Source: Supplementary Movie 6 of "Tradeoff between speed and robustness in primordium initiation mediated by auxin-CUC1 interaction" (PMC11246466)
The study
The authors ask how Arabidopsis flower buds position and time the start of their sepals (the outermost floral organs), and how auxin signalling and the boundary transcription factor CUC1 are involved. They live-image buds on dissected inflorescences kept in culture, comparing wild type with several mutants.

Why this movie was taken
It is one of a set of five, one per genotype (wild type, 5mCUC1, cuc1, drmy1, drmy1 cuc1). This one follows a single bud of the drmy1 mutant (development related myb-like 1). Left panel: DR5::3xVENUS-N7, a nuclear reporter of auxin signalling (cyan; brighter means stronger signalling). Right panel: the same DR5 signal merged with chlorophyll (magenta), which shows the tissue. Confocal imaging; time points are 6 h apart, with the time printed from -18 h to 60 h, where 0 h is the beginning of floral stage 2. Parts of neighbouring tissue may be in view. Scale bar 25 µm.

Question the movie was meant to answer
Where in a drmy1 bud is auxin signalling seen, and how does its pattern change, if at all, as the bud develops?

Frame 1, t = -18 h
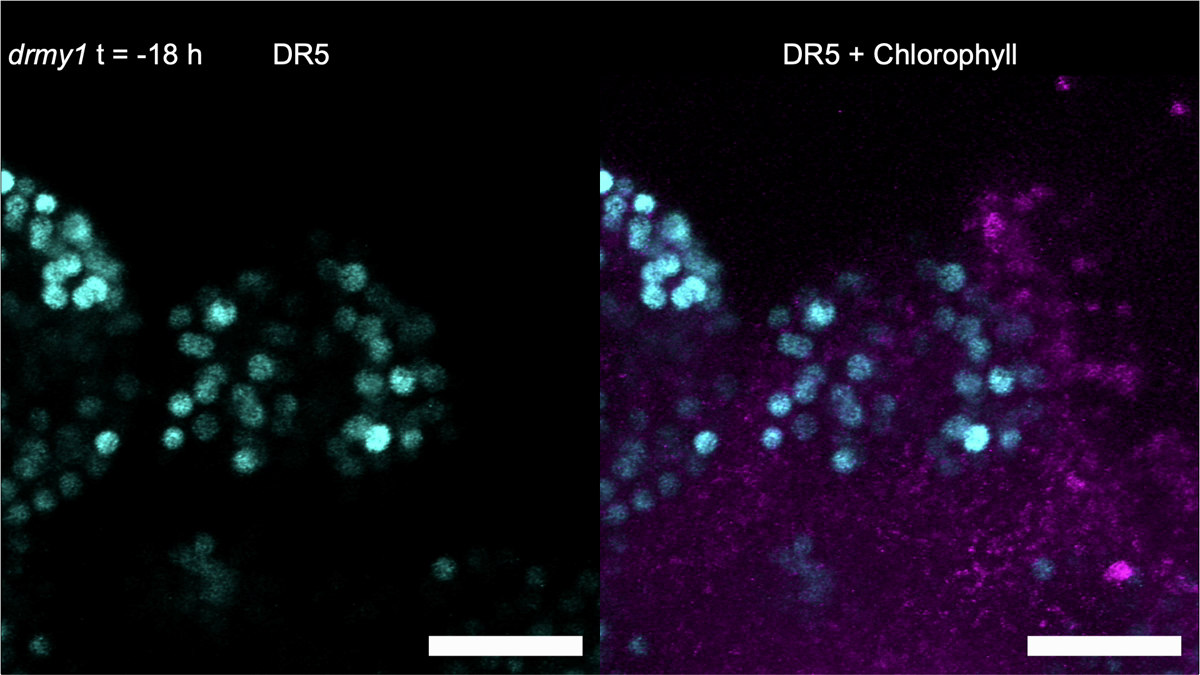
The subject is a young drmy1 flower bud, a dome of dividing meristem cells that has not yet reached stage 2 and shows no sepal bulges. In wild-type Arabidopsis, four sepals arise around such a dome: one outer and one inner first, then two lateral, with DR5 peaks reported in the same order (PMC3264561). PIN transporters concentrate auxin at those sites, where ARF transcription factors turn on growth genes, while CUC1 helps hold back growth in the boundaries between them. Earlier work found that drmy1 sepals start late and variably (PMC12338598), so the question is whether auxin responses in this bud settle into regular peaks. DR5 reports the transcriptional response rather than auxin itself, and its stable nuclear VENUS can linger after signalling falls.

At 18 h before stage 2, auxin response is already patterned, but coarsely. DR5-positive nuclei form two loose groups on opposite flanks of the dome, with few and dimmer nuclei between them. With the bud base facing the inflorescence, these flanks are the lateral sepal positions. The companion wild-type bud also has two lateral groups at this time, but with tight bright cores, so here the position is broadly normal and the focus is poor. Within each group, one or two bright nuclei sit beside much weaker neighbours, so adjacent cells differ in response or in accumulated reporter. A neighbouring structure, probably an older bud, has a tighter, stronger cluster, showing that drmy1 tissue can mount a strong auxin response.

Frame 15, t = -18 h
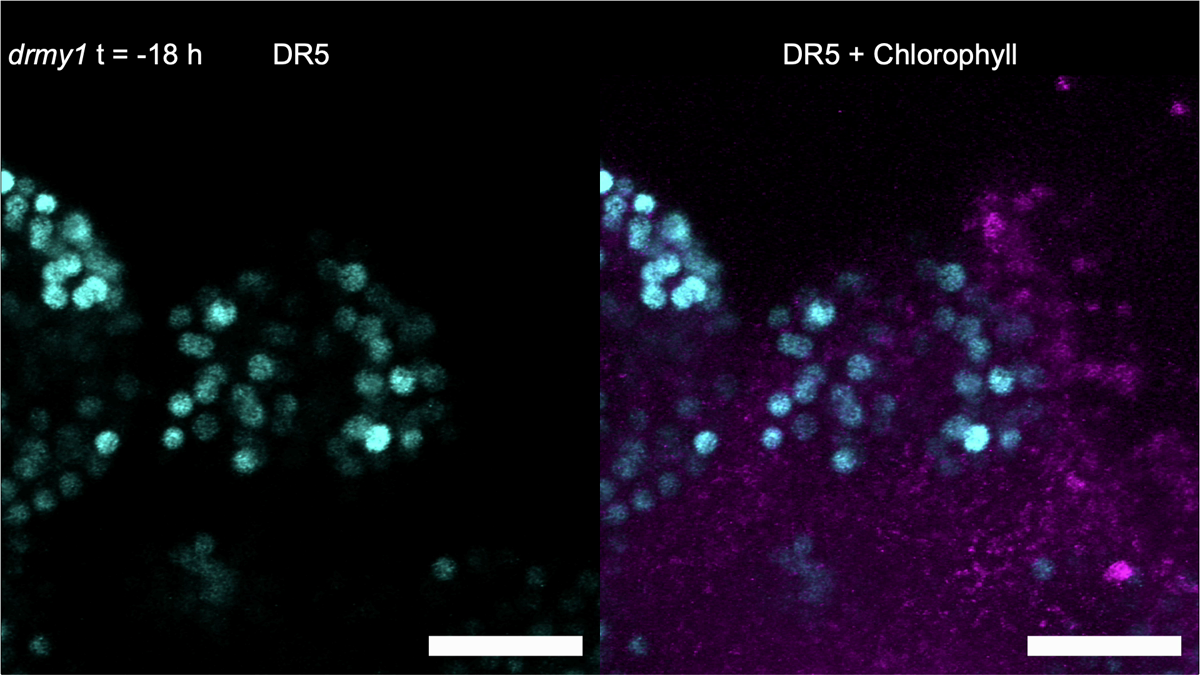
The bud has not changed, because both frames show the same -18 h time point: every DR5-positive nucleus in the two flank groups keeps its place and its brightness relative to its neighbours. No biological time has passed, so this says nothing about whether the auxin response is stable or shifting. The first real test comes at the next 6 h step, which can show whether these loose groups sharpen into discrete peaks, as expected before sepals start in wild type, or stay diffuse.

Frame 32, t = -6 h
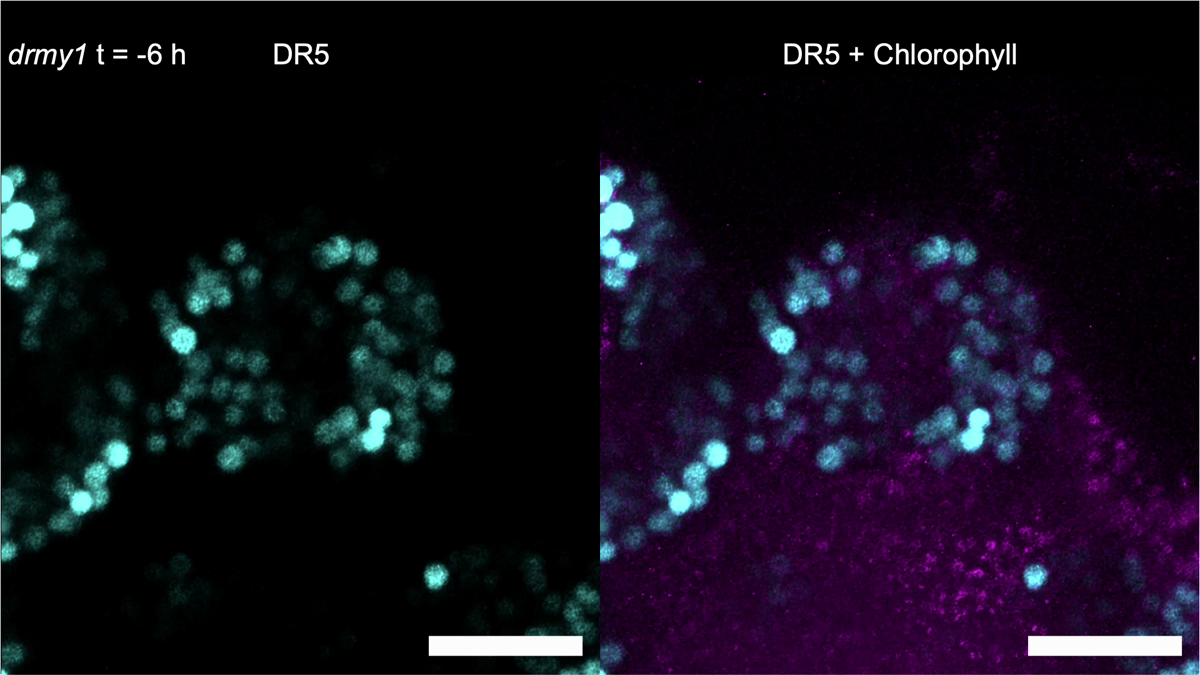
The bud's auxin response appears to rise and then partly fall, but it stays broad and does not focus into discrete peaks. By -12 h more nuclei on both flanks are DR5-positive and many are brighter, especially along the outer edge of one flank. Average signal in the bud about doubles. It rises at least as much in neighbouring tissue, so much of this step may be a shared culture or imaging effect rather than a response of this bud. By -6 h the bud has lost about a third of its signal, and neighbouring tissue has lost about 20 to 35%. Only the flank facing the neighbour falls further, by more than 40%, leaving one strong nucleus among weak ones. That excess could reflect weaker transcription plus dilution of stable VENUS by division.

On the opposite flank, one very bright nucleus at -12 h is replaced by two touching, similarly bright nuclei at -6 h. This probably reflects a division passing reporter to both daughters, so a bright spot can mark a lineage as well as a local auxin maximum.

The middle of the dome remains nearly DR5-negative, so the two-flank pattern is stable even though individual cells vary. Six hours before stage 2, four separate sepal-like maxima are still not evident.

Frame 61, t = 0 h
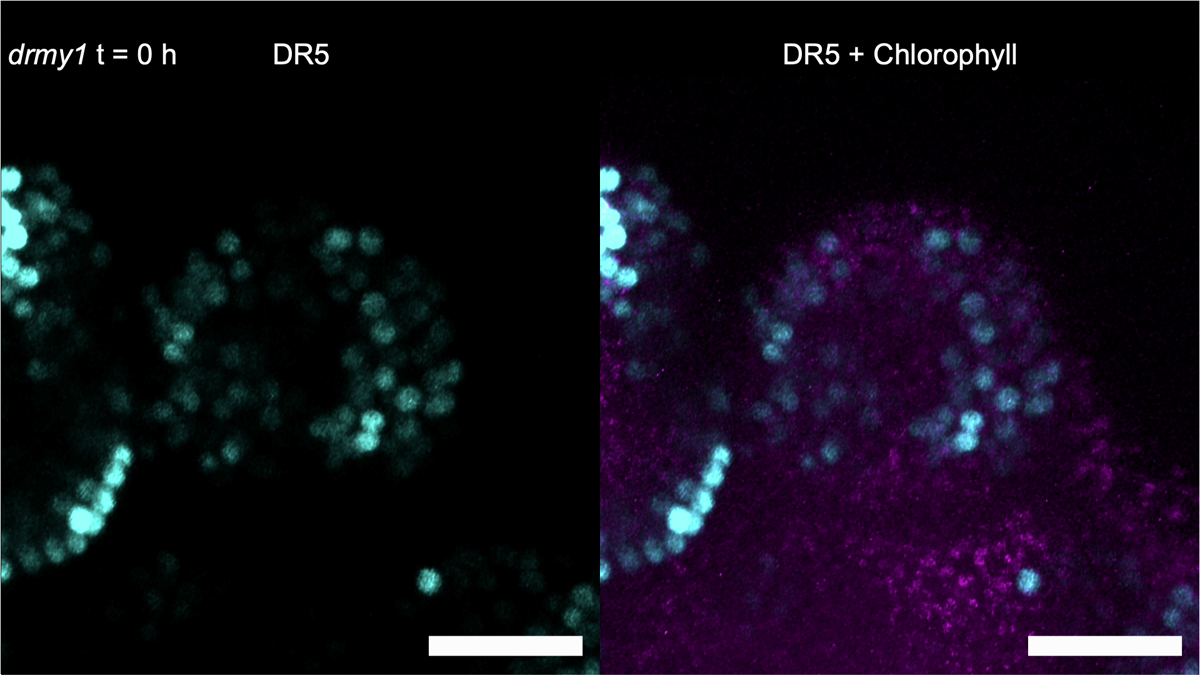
The bud enters stage 2 with its auxin response falling rather than focusing into sepal-like maxima. Nuclei on both flanks dim, most strongly on the flank facing the neighbouring bud, where average signal halves and the patch of moderately DR5-positive cells nearest the bud base is now barely above background. The opposite flank loses about a third, so the two sides are becoming unequal. The large neighbouring bud holds its signal over the same 6 h, while nuclei elsewhere on the inflorescence dim by about a quarter. A general loss of detection is therefore unlikely to explain the whole fall, and DR5 transcription is probably weakening within this bud.

The one strong nucleus on the dimming flank is replaced by two touching, weaker nuclei, probably daughters sharing its VENUS. The earlier bright pair opposite is still paired but dimmer, without an obvious new division, so dilution by division alone probably does not explain the decline.

The dome centre stays nearly DR5-negative. The remaining signal forms a patchy, broken ring, leaving no clear set of four sites to guide sepal initiation.

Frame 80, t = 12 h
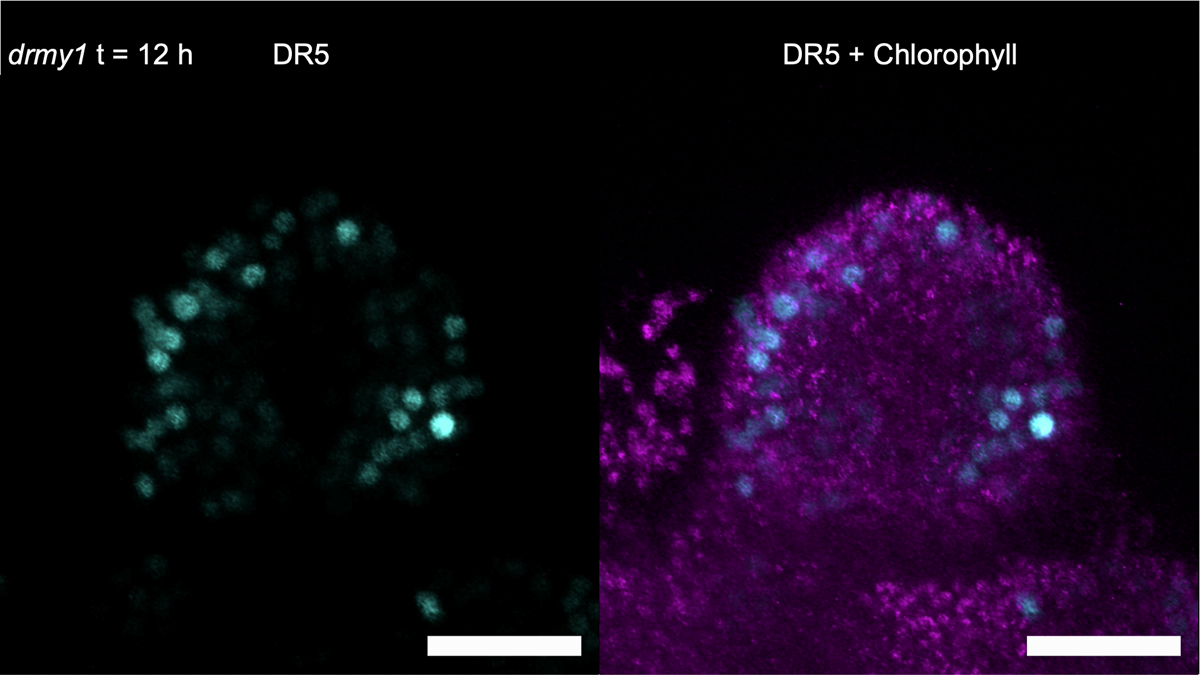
The bud's auxin response shifts around its periphery instead of settling into sepal-like maxima. By 6 h the flank facing the neighbouring bud has dimmed further, but the opposite flank does not simply fade. Its old bright pair weakens while two nearby cells, only moderately positive at 0 h, roughly double in brightness. This handover between neighbours points to renewed, cell-variable transcription rather than slow loss of stable VENUS. By 12 h one cell in that area stays very bright while most others are weak. The facing flank now recovers, about doubling its signal in a chain of moderately bright nuclei that extends toward the top of the bud.

The neighbouring bud loses its intense DR5 signal between 6 and 12 h, leaving only coarse chlorophyll patches. It was probably removed or damaged, so I would not read this as natural auxin decline. Its loss could have altered local auxin flow, or simply exposed this flank to better imaging.

The bud has enlarged modestly, yet its centre remains nearly DR5-negative and no distinct sepal bulge is evident 12 h into stage 2.

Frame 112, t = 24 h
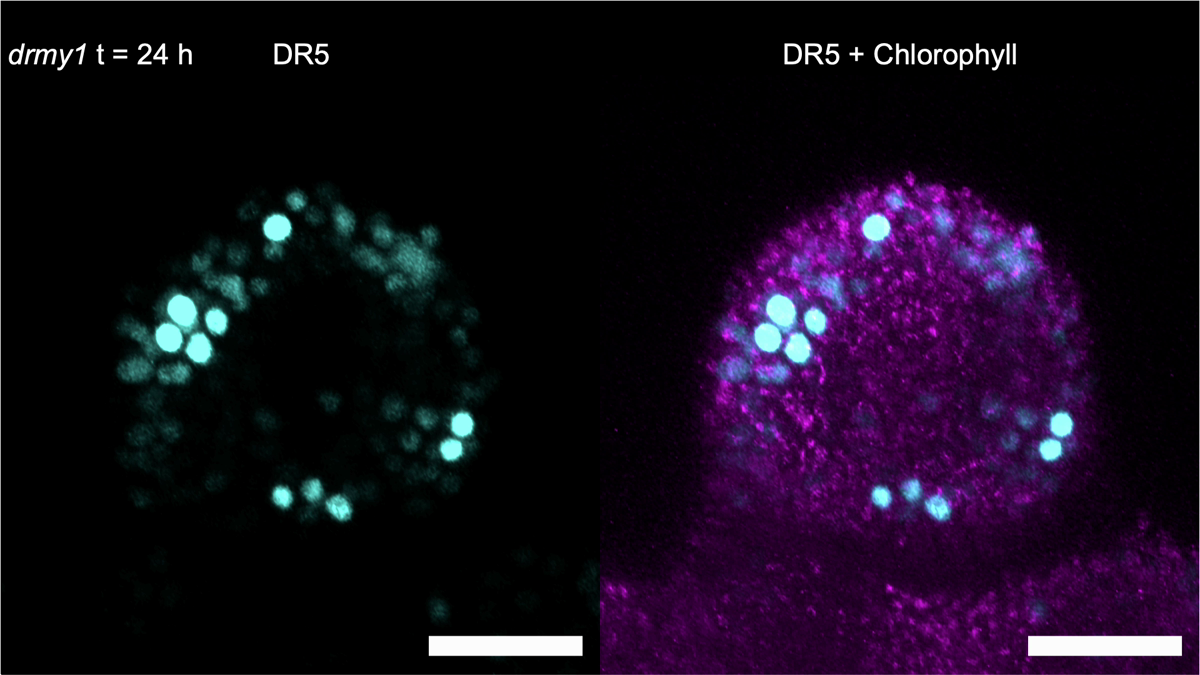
The bud's auxin response now concentrates into local foci, but they appear one after another and are unevenly spaced. By 18 h, four adjacent cells on the flank that faced the lost neighbour become intensely DR5-positive, while a single cell near the top of the dome, the outer-sepal side, also brightens. Opposite, the one very bright nucleus is replaced by a close pair, probably its daughters. Both remain strong, though nuclei this bright are at the ceiling of the display and partial dilution would not show.

By 24 h these foci persist, and three cells near the bud base, the inner-sepal side, go from near background to strong signal within 6 h. That suggests new activation, although a slight tilt could have helped expose them. On the upper part of the opposite flank, a large hazy signal appears among weak nuclei, possibly a cell in mitosis whose VENUS has left the nucleus.

The delay in focusing belongs to the flanks. The companion wild-type bud has tight lateral clusters from before stage 2, whereas this bud loses its lateral signal and rebuilds it. The top focus starts at about the wild-type time, and the basal one is no later than in that bud. Auxin transport feedback may be amplifying small differences between cells. The centre stays nearly DR5-negative, and no clear sepal bulge has formed.

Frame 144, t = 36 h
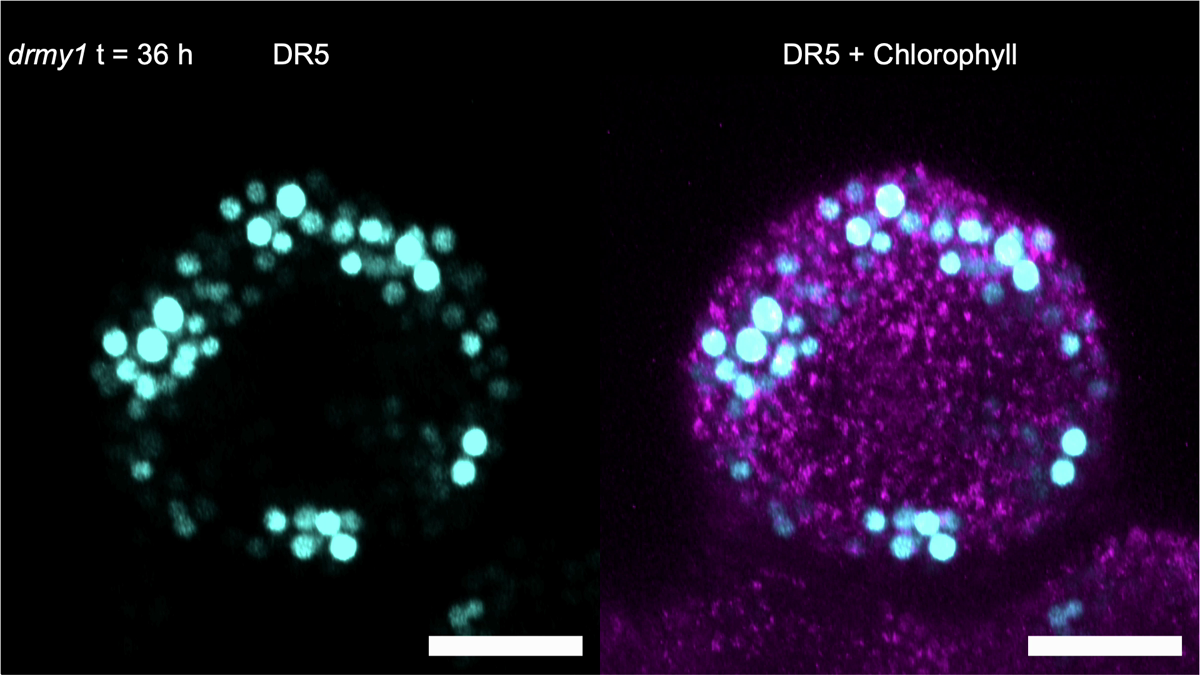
The auxin response is being reinforced at separate sites around the bud, and most foci now recruit neighbouring cells. By 30 h, two touching, intensely DR5-positive nuclei replace the hazy signal on the upper part of the flank, as expected if a cell there divided and its daughters then responded strongly. By 36 h several cells beside them have brightened. Next to the single-cell focus at the top, another hazy signal at 30 h gives way to compact nuclei at 36 h, so division and new activation together turn that focus into a small cluster. The basal row of three grows to about six nuclei. In the oldest cluster, two large nuclei stay intense while smaller, dimmer ones replace the other two, probably through division, and outer neighbours switch on.

The close pair on the opposite flank persists without recruiting, so foci mature unequally. Feedback through PIN transport could explain such local growth, with weak cells between the foci drained of auxin.

About five foci are now present, two of them close and linked by an arc of moderate signal, unlike four evenly spaced sepal sites. The bud enlarges and its centre falls to almost no signal, but I still see no clear sepal bulge.

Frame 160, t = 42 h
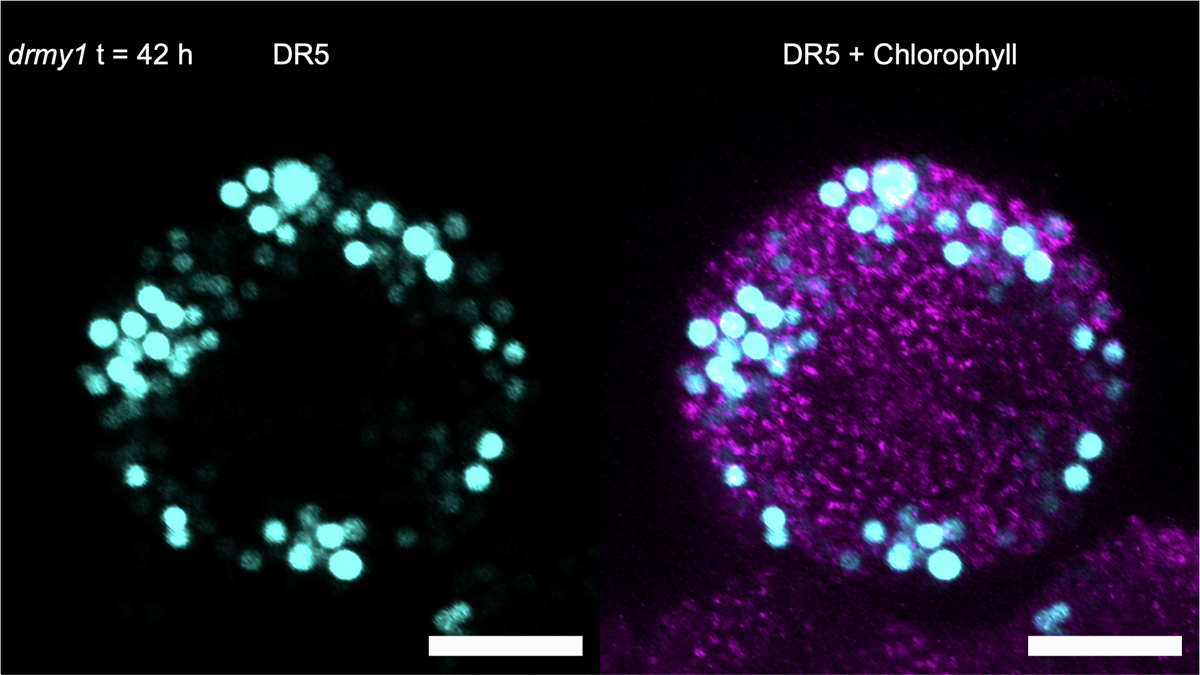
The foci are consolidating through cell division and stronger signalling, while new weak sites still switch on between them. In the oldest cluster, the two large nuclei are replaced by two pairs of smaller nuclei. These are probably daughters, and all four are still intense. DR5 transcription may be keeping pace with dilution, but nuclei this bright saturate the display, so a moderate fall would be hidden. In the top cluster, the brightest nucleus gives way to a larger, ragged-edged signal, perhaps VENUS spreading through a cell in mitosis, while two outer neighbours brighten strongly.

Signal in the arc joining the top and upper-flank foci becomes more uneven: two cells brighten as several weak ones fade, so the cells there may be competing for auxin. Between the oldest and basal clusters, a previously faint pair becomes bright and a single nearby cell strengthens, so activation is still spreading around the rim.

The isolated pair persists, now with weaker positive cells farther along its flank. The bud widens around a nearly DR5-negative centre. Auxin response is therefore confined to the periphery but not to four sites, and no sepal bulge is clear.

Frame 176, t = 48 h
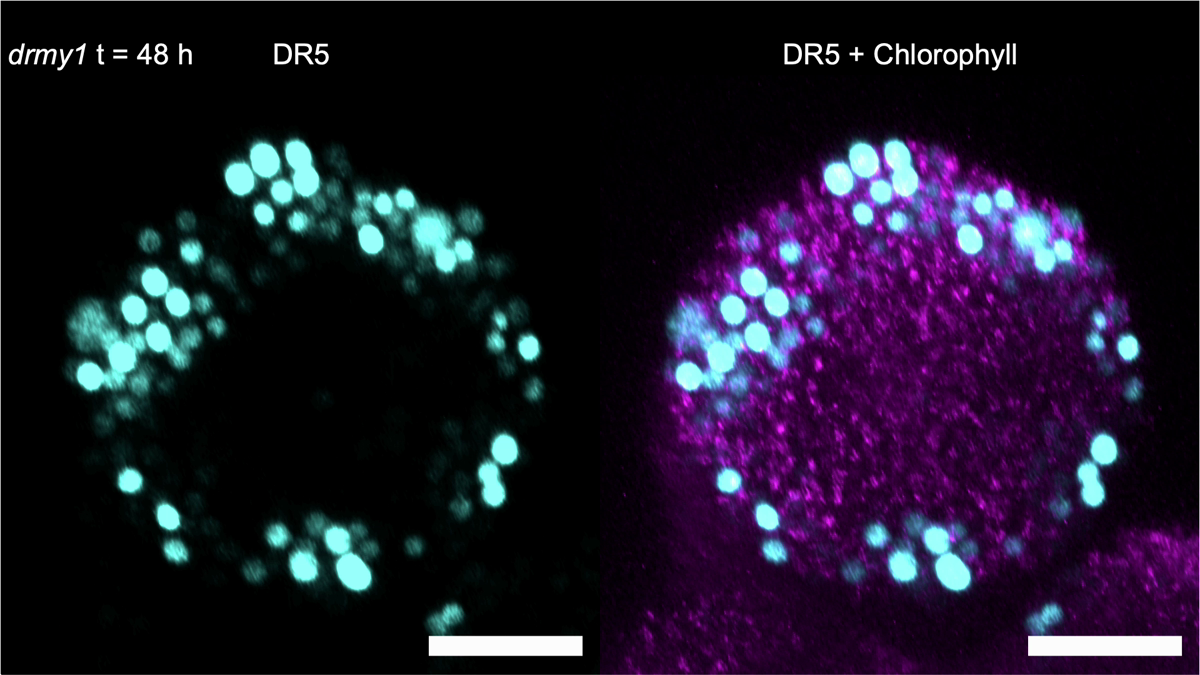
The auxin foci now grow mainly through division of cells already responding, with little new activation between them. The ragged-edged nucleus in the top cluster resolves into two touching, intense nuclei, which supports my guess that it was in mitosis. In the upper-flank group, at least two bright nuclei give way to smaller pairs, while another becomes large and hazy, as does one at the outer edge of the oldest cluster. These are probably dividing cells whose VENUS disperses when the nuclear envelope breaks down, so their softer signal need not mean weaker auxin response.

The isolated pair becomes three as one cell apparently divides, and a neighbour farther along that flank brightens. The basal group barely expands.

The bud enlarges around its nearly DR5-negative centre, to a radius of about 40 µm. Its rim departs from a circle by only about 2 µm at the top cluster, part of which was already present at earlier times, and by less at the oldest cluster. Any sepal outgrowth would therefore be very slight, and a view from above cannot confirm it. The spacing of the foci remains irregular.

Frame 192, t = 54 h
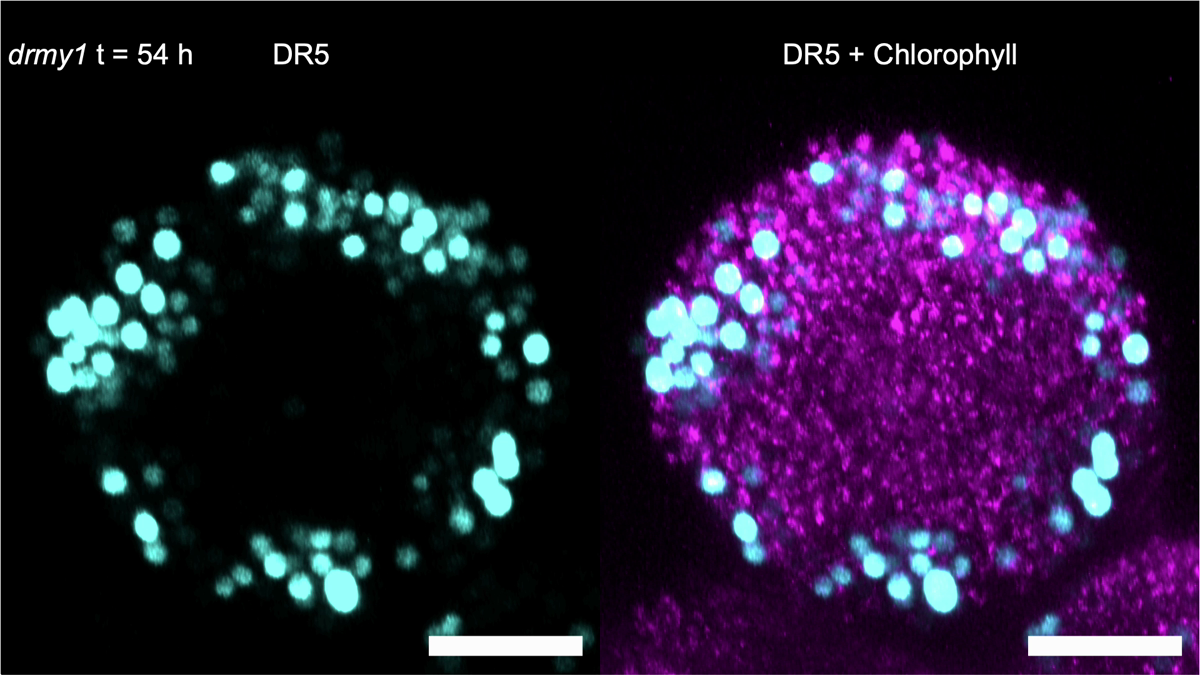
The oldest focus keeps growing as an auxin-responsive domain, while most of the top focus is missing from this time point. In the oldest cluster, the hazy nucleus gives way to compact, intense nuclei at the outer edge, supporting mitosis. This crowded group lies right at the rim, but the bud outline beside it stays close to circular, so the growing response is not yet matched by a visible sepal bulge.

The top cluster loses most of its outermost intense nuclei within 6 h, leaving a few scattered bright ones. Stable VENUS should not disappear so fast through weaker transcription or division alone. The tissue edge there is unbroken and has even moved slightly outward, so loss of the cells is unlikely. Chlorophyll in that region looks coarser and brighter than before, as if a different depth was sampled. The responding cells were most likely tilted out of view or outside the imaged depth, and I would not read this as a fall in auxin response.

In the upper-flank group, the other hazy nucleus resolves into a bright pair. The isolated trio becomes four, and the basal group gains small, dimmer nuclei, probably daughters plus some newly responding cells. Auxin response stays peripheral and unevenly spaced.

